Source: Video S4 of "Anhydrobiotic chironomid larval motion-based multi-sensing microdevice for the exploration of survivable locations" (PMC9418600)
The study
Larvae of the African sleeping chironomid, Polypedilum vanderplanki, survive almost complete drying and can resume activity in water. The authors build a chip with interdigital comb electrodes and test whether it can report the state of larvae placed on it, without powering the sensing part.

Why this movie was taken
It pairs a camera view with the chip's electrical output, 2 h after larvae were put on the device, at 30°C (the main text says 1 h). A companion movie was taken just after placement. It is a screen recording. Left: data-logger window, voltage as a red trace; grid 2 mV per division vertically, 1 s per division horizontally; clock times printed above. Right: synchronized USB camera view (30 fps camera) of the larvae, in natural colour with no fluorescent marker, in a water-filled PDMS pool over nickel electrodes (teeth 80 µm wide, gaps 20 µm). About 10 larvae are used per device. The logger clock advances about 81 s over the movie. No scale bar.

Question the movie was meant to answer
What do the larvae do on the electrodes at this time, and what does the voltage trace show meanwhile?

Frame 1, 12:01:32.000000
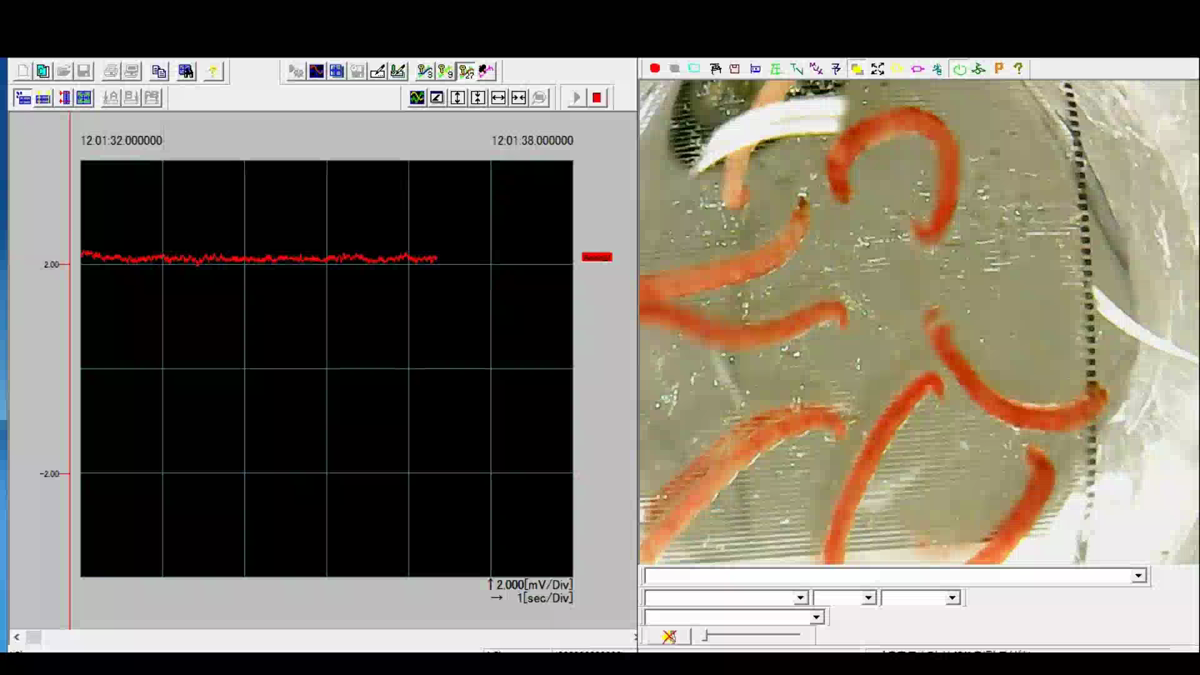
These are larvae of the sleeping chironomid, *Polypedilum vanderplanki*, lying in water over a comb of nickel electrodes. Each is a soft, segmented tube in which body-wall muscles work against pressurised haemolymph, so contracting one side bends the body. The red is natural: chironomid larvae carry haemoglobin dissolved in the haemolymph. In other work, dried larvae survive by replacing water with trehalose and protective proteins, and rehydration restores muscle and nerve function. The experiment asks whether that activity registers in a chip whose sensing part is unpowered. A moving body probably disturbs the ions at the metal-water interface, shifting the voltage between the combs.

About eight larvae are in view, full-bodied and red rather than shrivelled, so they look hydrated. They hold different postures, one arched into a horseshoe and several with hooked ends, as expected of flexible bodies, though posture alone does not prove active muscle. The blurred tip of one larva and the streaks along another may mean movement, but video smear could do the same.

The voltage stays near 2.1 mV with only fine noise over roughly four seconds, so no large electrical event accompanies this moment. Whether the larvae are quiet, or moving without a detectable signal, needs later frames.

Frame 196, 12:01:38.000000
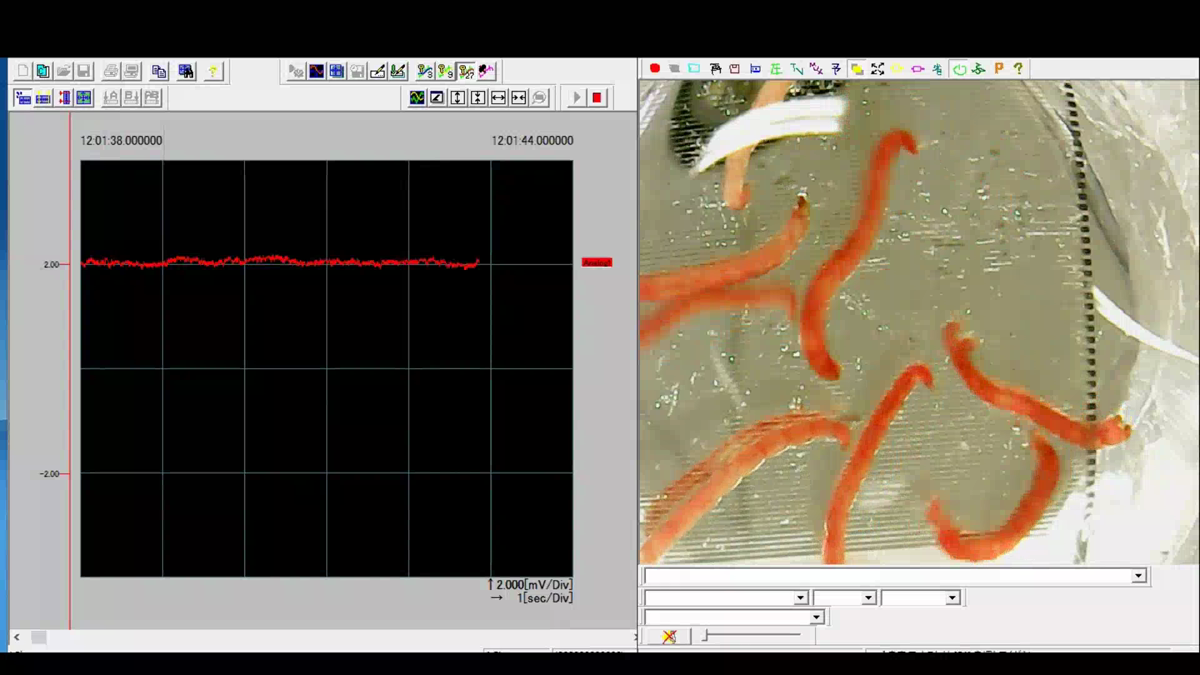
The larvae are alive and actively bending, which settles the doubt about posture: their neuromuscular system works. Over six seconds the arched larva swings one end outward, coils into a ring, then unrolls into a shallow S further across the electrodes, its leading end smeared by fast movement. Such reversals imply that muscles on opposite sides shorten in turn, with the haemolymph passing force along the body. The larva at the left edge waves its free end up and down repeatedly; similar undulation drives water through chironomid tubes in other work [PMC9675818], but here it could equally be searching or swimming. A lower larva curls into a hook and re-extends within about two seconds, and its neighbour sweeps into a C.

Activity is uneven: the larva with a dark tip and the pale one above it hardly move, so they may be resting or less fit.

The voltage stays near 2 mV, with ripples of about 0.1–0.15 mV. In the companion recording, made just after placement with larvae almost motionless, slow ripples are about four times smaller, so part of this rippling may come from movement. Vigorous bending still gives no large signal, perhaps because it happens above the metal or because several larvae's effects cancel across the comb.

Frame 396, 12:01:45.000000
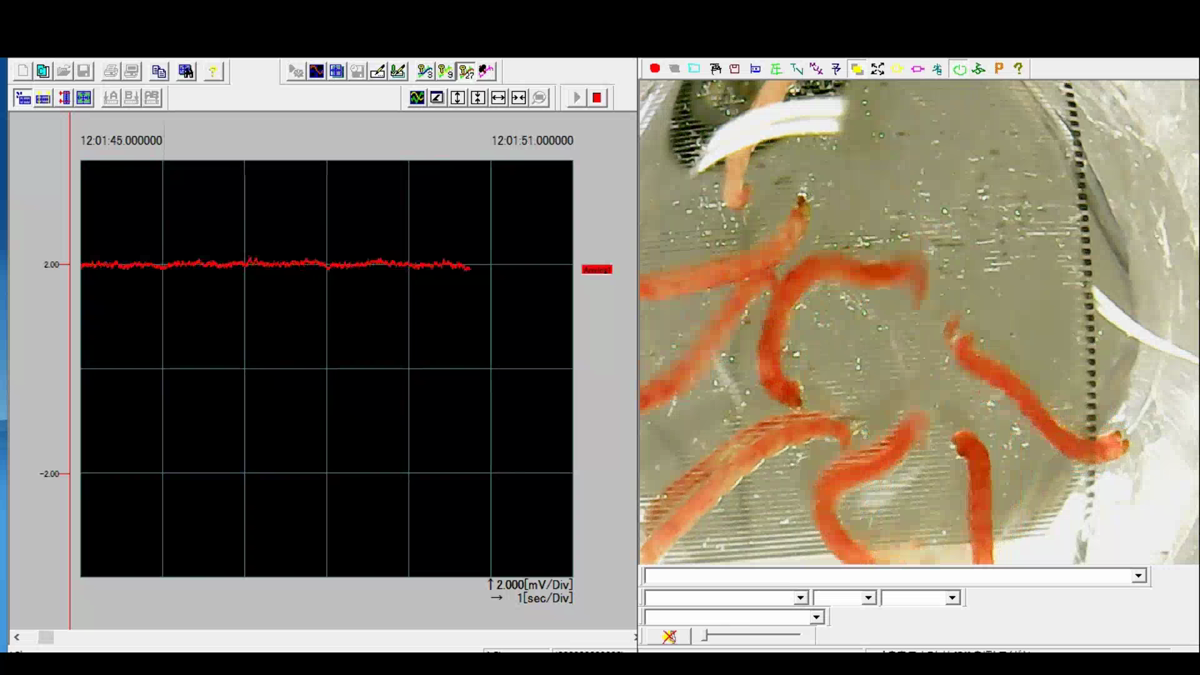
The central larva now beats: one end stays nearly in place while the rest of the body swings between an outstretched S and a hooked or bowed shape, about 1.2 times a second for the whole interval. A repeat time below one second, kept up over several beats, suggests motor circuits in the ventral nerve cord driving opposite body-wall muscles in alternation; the still end probably grips with its hooked prolegs or mouthparts. The dark tip at that end may be the head capsule, though the view is too coarse to be sure.

The lower larva extends until its tip meets a neighbour's, stays there for over a second, then withdraws and folds into a tight bend. The contact may be accidental. The larva that had swept into a C straightens and shifts partly out of view, while the left-edge larva keeps waving. The same pale, dark-tipped larva barely moves.

The voltage stays near 2.0 mV, with ripples of only about 0.1 mV. This strengthens the earlier point that visible bending, even by several larvae, need not give a large signal.

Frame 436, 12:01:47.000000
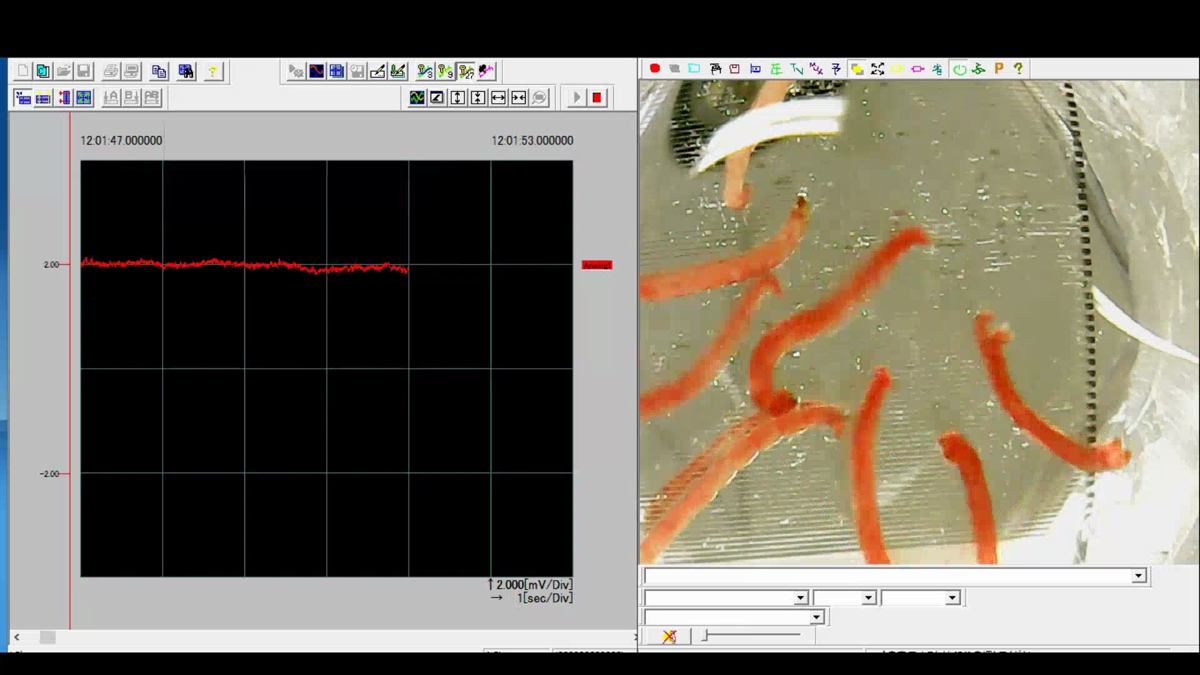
The central larva goes on beating. In a little over a second of new trace, its free body straightens from a C into an outward S, folds back into the C, and straightens again, while its dark-tipped end stays almost in place. This supports an anchored end and continued left-right alternation of the body-wall muscles.

The lower larva behaves differently: it curls tightly, flicks open in a fraction of a second, then holds a nearly straight posture and only slowly relaxes its remaining curve. The left-edge larva keeps waving and the right-hand one bows its free end, whereas the pale, dark-tipped larva stays still.

The voltage sags by about 0.15 mV within half a second as the lower larva curls, just before its flick, then recovers only partly, to about 1.95 mV. That is slightly larger than most earlier ripples, but the trace and the camera are aligned only to a few tenths of a second, so the link remains uncertain.

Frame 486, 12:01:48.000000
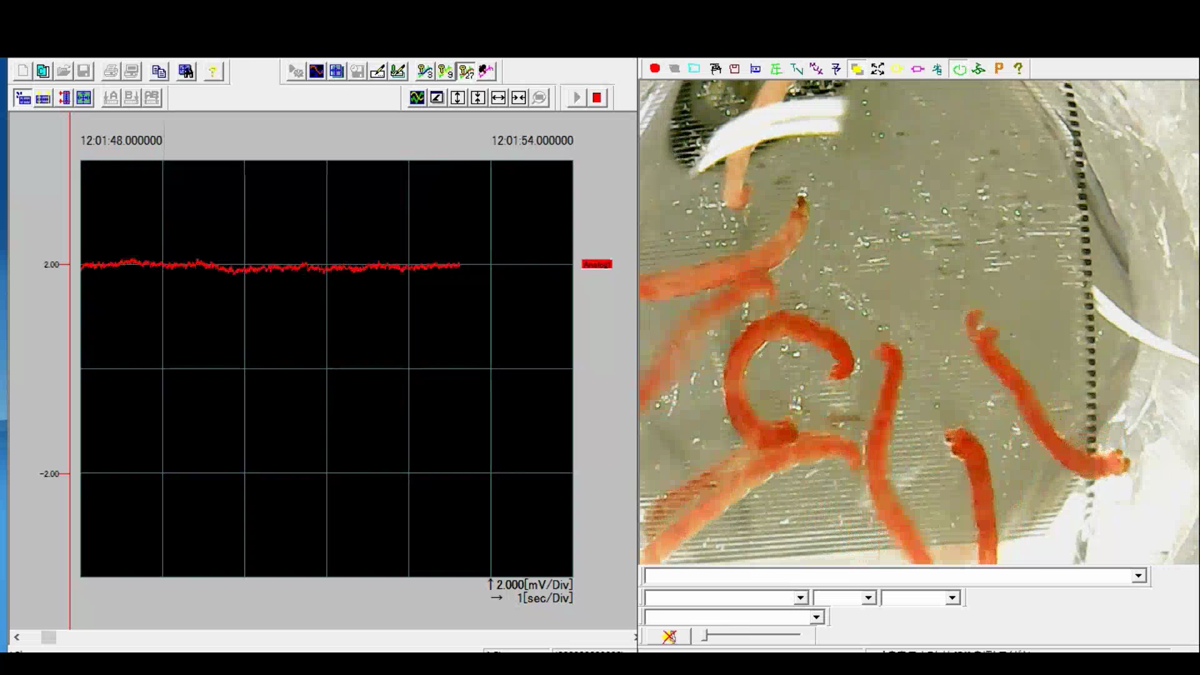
The central larva folds quickly and then holds the pose, which breaks its run of beats. In the first half second or so the bend deepens near the anchored, dark-tipped end while the free part is still fairly straight. The free tip then hooks over, and the body settles into an even C that it keeps for most of the last second. This order suggests that segmental muscles on one side contracted in sequence toward the free end, then stayed active, although passive whipping of the free part could add to it.

As the tip hooks, it meets or overlaps the lower larva's end. The lower larva, nearly straight earlier, now sways between a shallow bow and an S about twice. Touch may contribute, but nothing here shows that it triggers the swaying. The left-edge larva keeps waving; the pale, dark-tipped one stays still.

The voltage remains just below 2 mV, with no clear step during the fold or the contact, so coupling between body movement and the electrodes still looks weak.

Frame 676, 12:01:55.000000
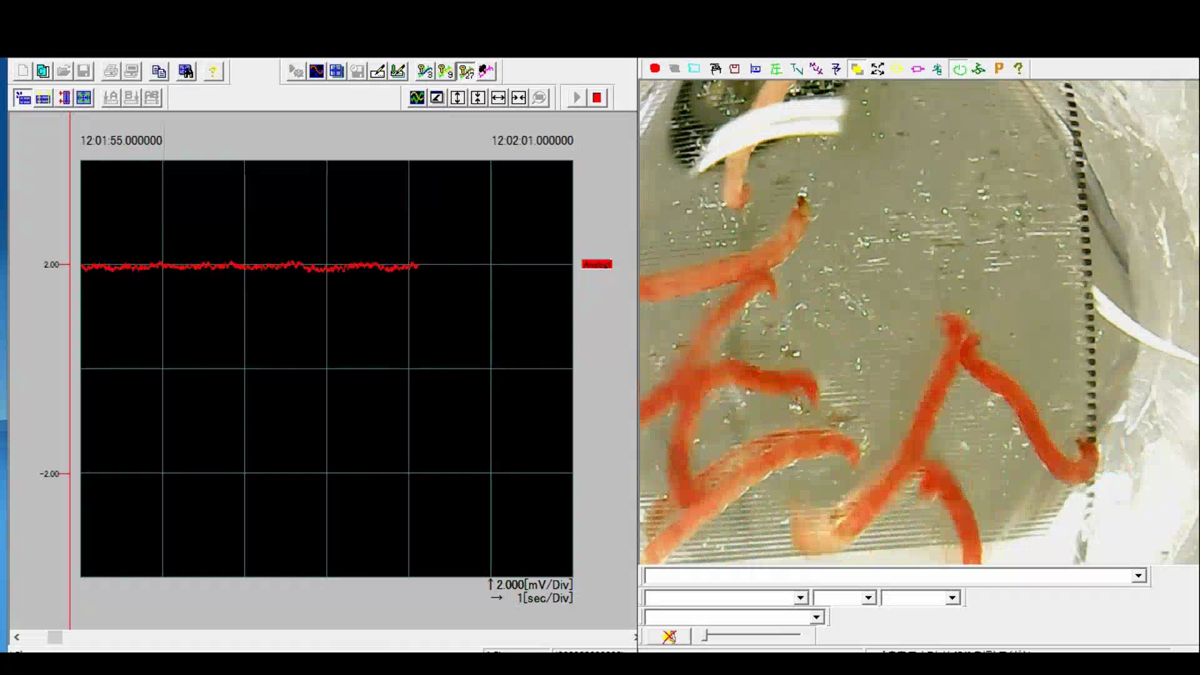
The larvae now shift their bodies as well as bend in place. The central larva opens its C over about two seconds, and the end I took for an anchor moves across the pale, slow neighbour and emerges on its far side. It curls there, then draws back as the body folds into a new C. Any grip was therefore temporary, and because this end looks plain red when exposed, its earlier darkness was weak evidence for a head capsule.

The lower larva straightens, leans over and crosses the right-hand larva's tip, while its other end swings into view, pale and smeared; neither end can be identified as head or tail. Hold-and-release by prolegs, combined with body bending, could move it this way, but no grip is resolved. The left-edge larva keeps waving; the pale, dark-tipped one stays still.

The voltage remains near 1.95 mV, with ripples of about 0.1 mV, so even displacement and contact between larvae leave no distinct electrical signature here.

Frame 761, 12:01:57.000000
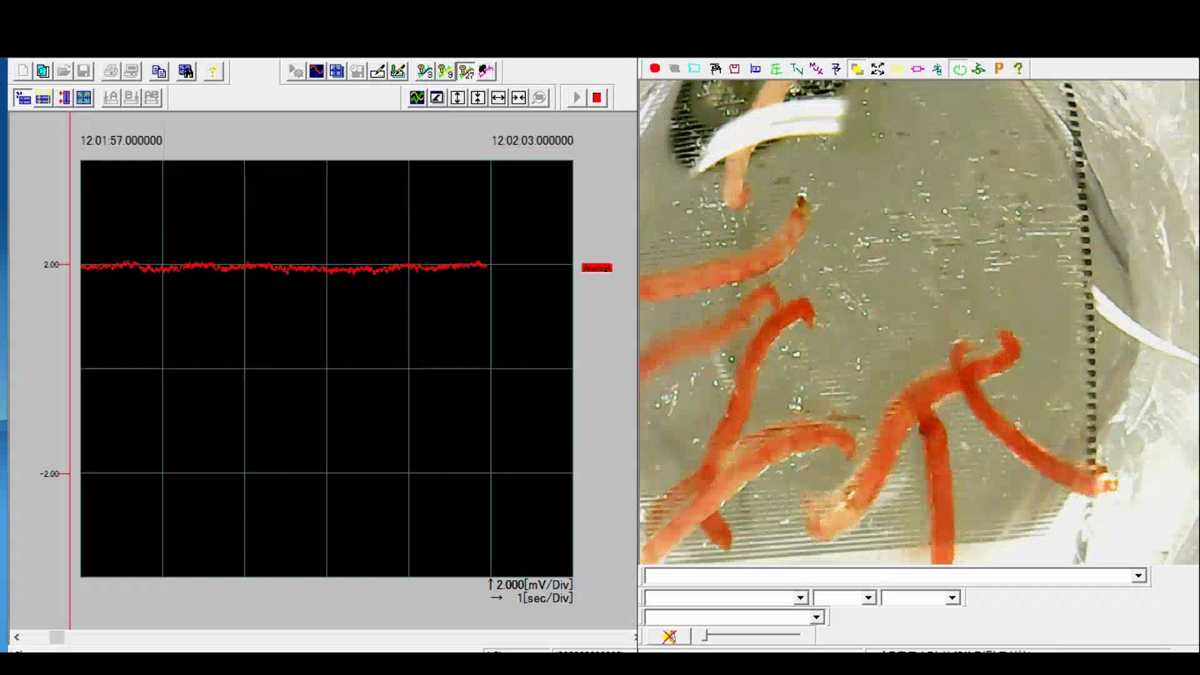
The central larva reverses its last manoeuvre: over just under three seconds its C opens into a shallow, nearly straight S, while the end that had drawn back pushes out again beyond the pale, slow neighbour. Relaxation of the shortened side and contraction of the opposite wall probably extend it, with haemolymph pressure keeping the body stiff. This back-and-forth looks more like local exploration than sustained travel.

The lower larva swings its pale, smeared end from side to side about three times, a little faster than once a second, while its other end stays over the right-hand larva's tip, then reaches past it. That is close to the central larva's earlier beat, so it probably reflects the same kind of left-right alternation in the motor circuits. The right-hand larva straightens and its outer end pushes back out past the electrode border, whereas the pale, slow larva still holds its arch.

The voltage sags by roughly 0.1 mV and returns to about 2.0 mV, within the earlier ripples, so several larvae moving together still give no distinct signal.

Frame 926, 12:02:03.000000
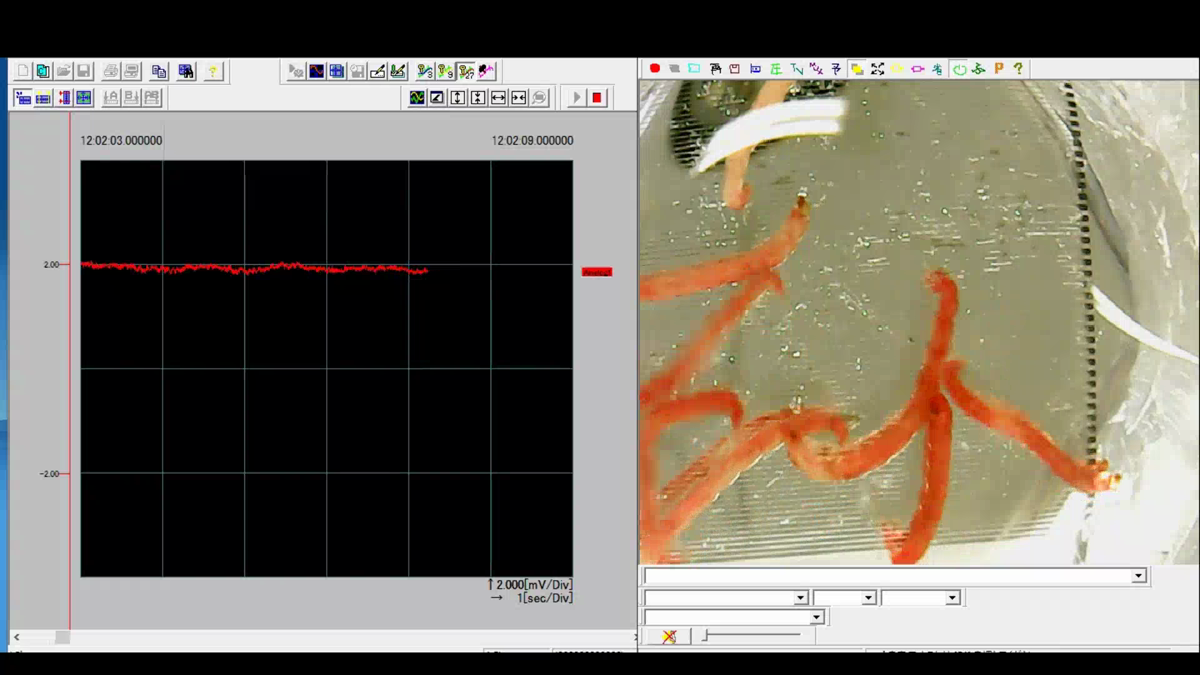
The central larva now leaves its position. For about three seconds its upper end swings between upright and outstretched beside the waving left-edge larva, roughly once a second. Within about a second its body then bows and the far end slips back from beyond the pale, slow neighbour. In the next second or so it folds toward the edge of the view, leaving a hooked portion visible, so this is travel rather than local exploration. Body-wall contraction with changing grip could move it, but no grip is resolved.

The lower larva keeps its upper body almost fixed while its pale end goes on swinging from side to side, reaching the slow neighbour's tip and finally curling around it. Only in the last second does its upper end swing upright. A dark spot at the curled end may be its head capsule or just overlap. The neighbour holds its arch, so it is unresponsive, or the two overlap without firm contact. The larva below bows, straightens and bows again.

The voltage stays at 1.9–2.0 mV with similar ripples, so even this relocation gives no distinct signal.

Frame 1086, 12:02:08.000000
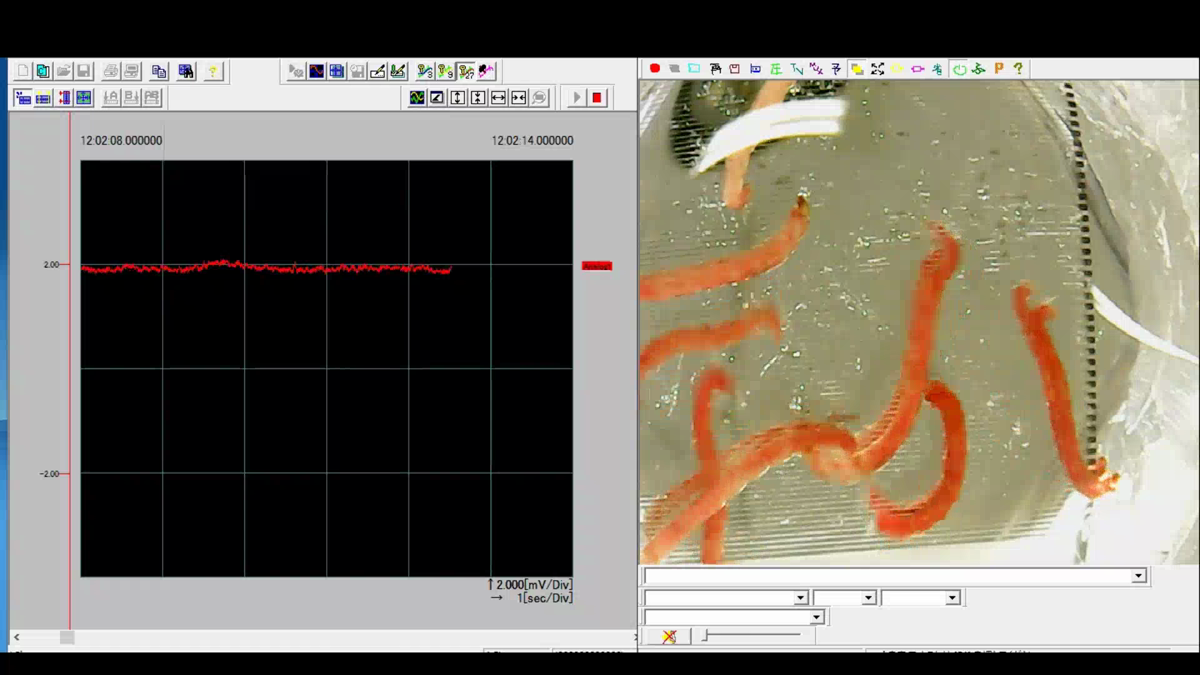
The lower and right-hand larvae now pivot around ends that stay put. The lower larva bows sharply into a C, then over about three seconds straightens and reaches upright, its pale end remaining at the slow neighbour's tip. Contraction along one side followed by the other would do this, with pressurised haemolymph keeping the reaching body stiff. The right-hand larva swings its inner end clear of the others, returns to touch them, then swings out along the electrode border while its outer end holds still. Proleg grip is a likely anchor for both, though unresolved.

The larva below progressively curls into an open C. The central larva, still partly visible, unfolds its hook and stands across the slow neighbour, whose body barely shifts; the left-edge larva keeps waving.

A bump of nearly 0.15 mV, lasting about half a second, falls close to the time the lower larva re-extends. It stands above the ripples of the last several seconds, but one coincidence does not establish a link.

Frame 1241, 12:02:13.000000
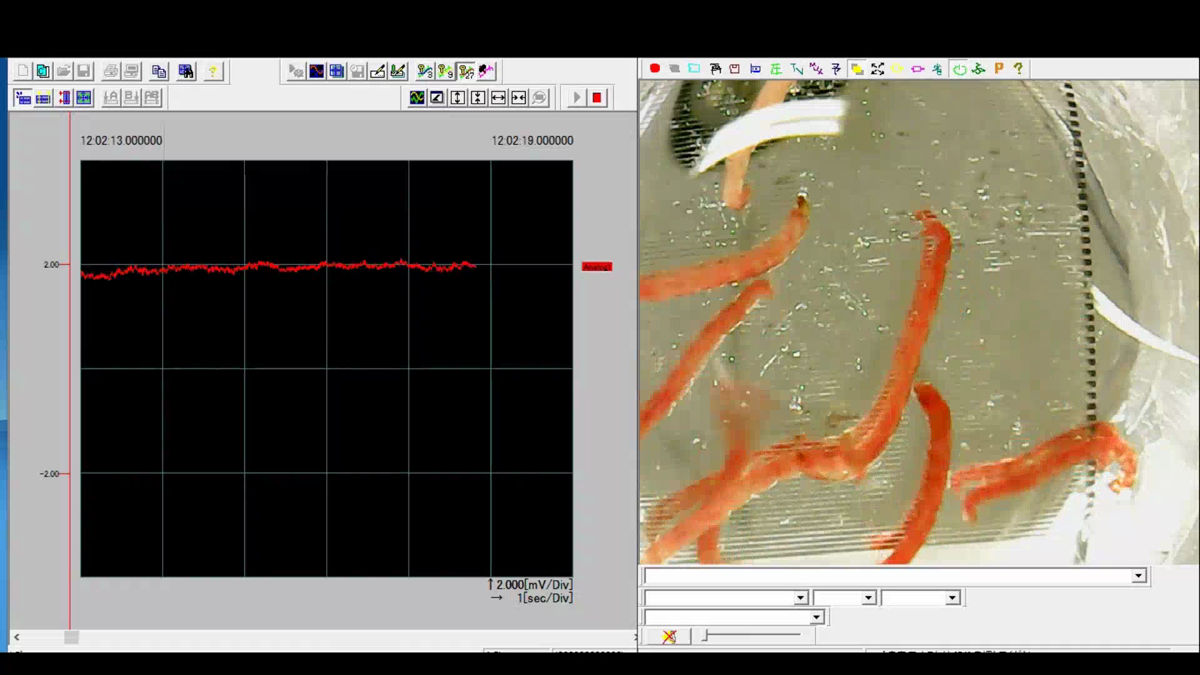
The right-hand larva makes the largest movement here, and its outer end stays near the electrode border throughout. Its inner end hooks over, straightens, then sweeps down beside the larva below, most of the arc in about the last two seconds. Body-wall contraction on one side, pivoting on a held end, would do this. Its outline ends doubled: the second, striped copy is probably its mirror image in the nickel teeth, which would mean that the swinging part is held above the metal.

The lower larva bows sharply, then re-extends within about a second and stays upright, shifting only its lean. Its pale, dark-tipped end lifts clear during the bow and then settles along the slow neighbour. The larva below unrolls its C while its upper end remains against the others. The central larva holds its hook, then blurs into fast motion; the left-edge larva keeps waving.

The voltage dips by nearly 0.2 mV for about half a second as the lower larva bows, then recovers. This is the clearest transient so far and fits that fast bow in time, yet the right-hand larva's larger swing leaves no matching change, so coupling remains unproven.

